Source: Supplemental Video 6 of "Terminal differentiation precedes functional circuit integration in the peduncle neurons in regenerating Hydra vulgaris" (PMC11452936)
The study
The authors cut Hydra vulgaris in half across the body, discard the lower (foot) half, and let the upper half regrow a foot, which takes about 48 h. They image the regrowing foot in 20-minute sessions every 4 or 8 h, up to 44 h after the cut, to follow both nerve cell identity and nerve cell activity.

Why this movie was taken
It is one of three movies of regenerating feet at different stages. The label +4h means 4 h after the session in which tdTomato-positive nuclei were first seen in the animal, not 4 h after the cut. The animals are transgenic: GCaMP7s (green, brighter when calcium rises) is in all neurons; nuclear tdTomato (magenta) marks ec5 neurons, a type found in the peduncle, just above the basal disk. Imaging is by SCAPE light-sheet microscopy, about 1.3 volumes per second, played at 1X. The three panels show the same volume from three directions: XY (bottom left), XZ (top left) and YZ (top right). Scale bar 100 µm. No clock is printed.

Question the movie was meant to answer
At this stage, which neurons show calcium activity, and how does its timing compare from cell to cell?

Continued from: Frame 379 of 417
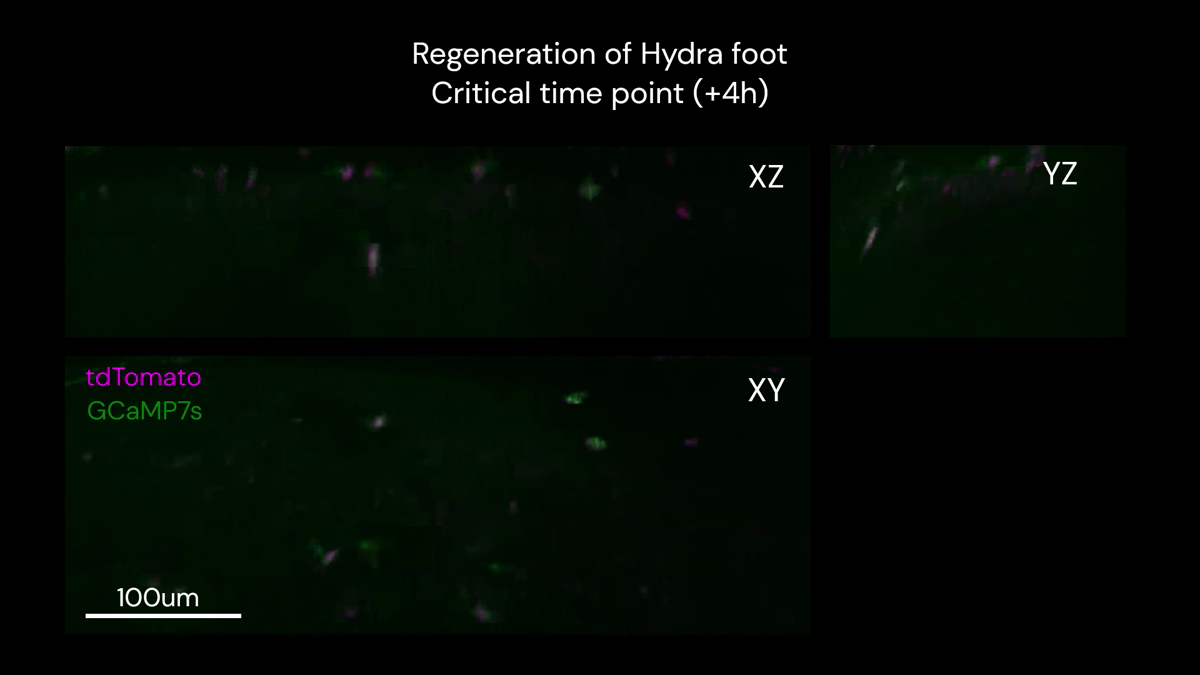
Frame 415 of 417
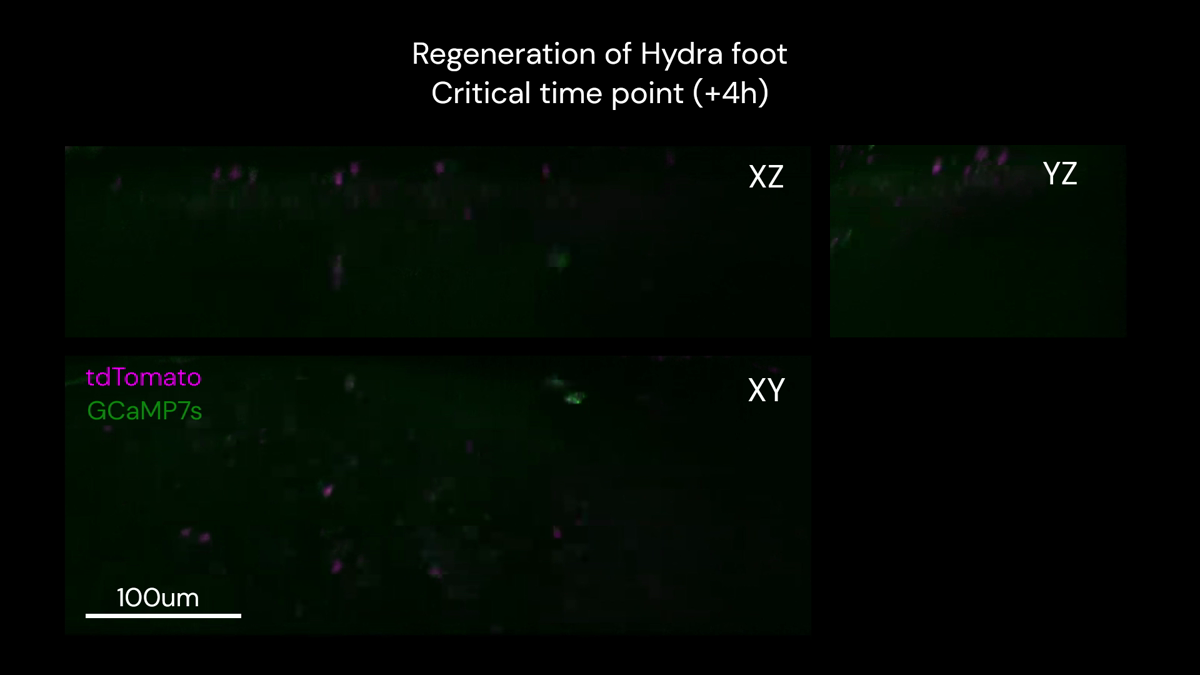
The active group lets its last calcium event drain and ends the movie quiet. GCaMP7s leaves the curved process, the upper ec5 nucleus's surroundings and the shallower ec5 cell during roughly the first half of the interval, at little-changed depth. The deep flank ec5 cell also turns from pale to mostly tdTomato before it sinks, so its calcium probably fell with theirs, supporting its participation. The lower nucleus stays unresponsive.

Most movement comes after this fall, as shallow nuclei drift about 30–45 µm in the direction of earlier quiet spells. The lower and shallower ones steadily draw about 24% closer, while the upper and lower ones, spaced across that direction, separate by roughly as much. Narrowing along one axis with lengthening across it suggests real tissue deformation, probably relaxation now that no firing interrupts it, although flank cells sink, so rolling contributes.

Across the movie, then, ec5 and probable non-ec5 neurons fire repeatedly and nearly together, though ec5 identity alone does not guarantee participation. Nearly every firing comes with a quick jump and widening of this tissue, at once or within about a second, and the quiet between brings slow recoil.

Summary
The upper half of the Hydra is rebuilding foot nerve net, and at this stage many cells already carry the ec5 nuclear marker while some neurons fire as a group. Most marked cells began with little GCaMP7s signal (frame 1). A shared calcium rise first appeared at frame 19, and about fourteen such events can be counted to frame 373. Each rose within one or two volumes and drained more slowly. Much the same neurons returned each time: an upper ec5 cell, a shallower ec5 cell, paired ec5 cells and a curved process without clear tdTomato. Some deeper and flank ec5 cells joined detectably in certain events. The group was quiet at frames 295 and 415. Each volume is held for three frames, so at 1.3 volumes per second the movie spans about 1.8 min and events came roughly 4–12 s apart. With nearly every event the tissue jumped quickly and widened along one axis, then drifted back while the group was quiet; rolling added to this.

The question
The movie largely answers. Several ec5 neurons show calcium activity, together with tdTomato-negative cells or processes, and they rise within the same volume in most events (frames 88, 133, 169, 217, 250, 298). The shallower ec5 cell may lead by one volume in two (frames 40–43, 193–196), but motion makes this uncertain. They also fall quiet together (frames 295, 415), although the shallower cell often drains late. One lower ec5 cell showed no clear response, even averaged over the events, so ec5 identity and participation are separable. Frame 217 is good evidence that ec5 cells themselves fire, because GCaMP7s fills the surroundings and branches of tdTomato nuclei. Lags below about a second cannot be resolved, the movie's compression makes slow falls look stepped, and movement and depth make flank cells uncertain. In intact animals ec5 neurons fire in unison with a spread near 0.06 s (PMC8144215), finer than this movie can test.

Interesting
1. An ec5 cell stays silent beside active neighbours (frames 43, 133, 217, 298). The ec5 programme may switch on before the cell joins the circuit, or its GCaMP7s may be too weak; intact ec5 cells also differ in response strength (PMC8144215). Fairly sure of the silence, unsure of the cause. Follow this cell in later sessions, stimulate it to check its indicator, and stain for gap-junction innexins.

2. Neurons without clear tdTomato fire with ec5 cells (frames 19, 43, 298). They could be another contraction-burst type or future ec5 cells whose activity precedes the marker. Fairly sure of co-activity, though some processes could belong to marked cells. Track them for later tdTomato, or add a second subtype reporter.

3. Firing and movement are coupled. Thirteen of fourteen events brought a jump to the same side with widening between two ec5 nuclei, and calcium led the largest step by about one volume in several (frames 40–43, 61–64, 169–172, 193–196, 334–337). The group may already drive muscle: intact ec5 firing is followed by contraction within about 0.4 s (PMC8144215). The body axis is not marked and the rest of the animal is out of view, so contraction elsewhere could be pulling this region, with a shared pacemaker driving both. Sure of the coupling, unsure of the cause. Image the whole animal with muscle calcium, then isolate the foot or silence ec5 cells.

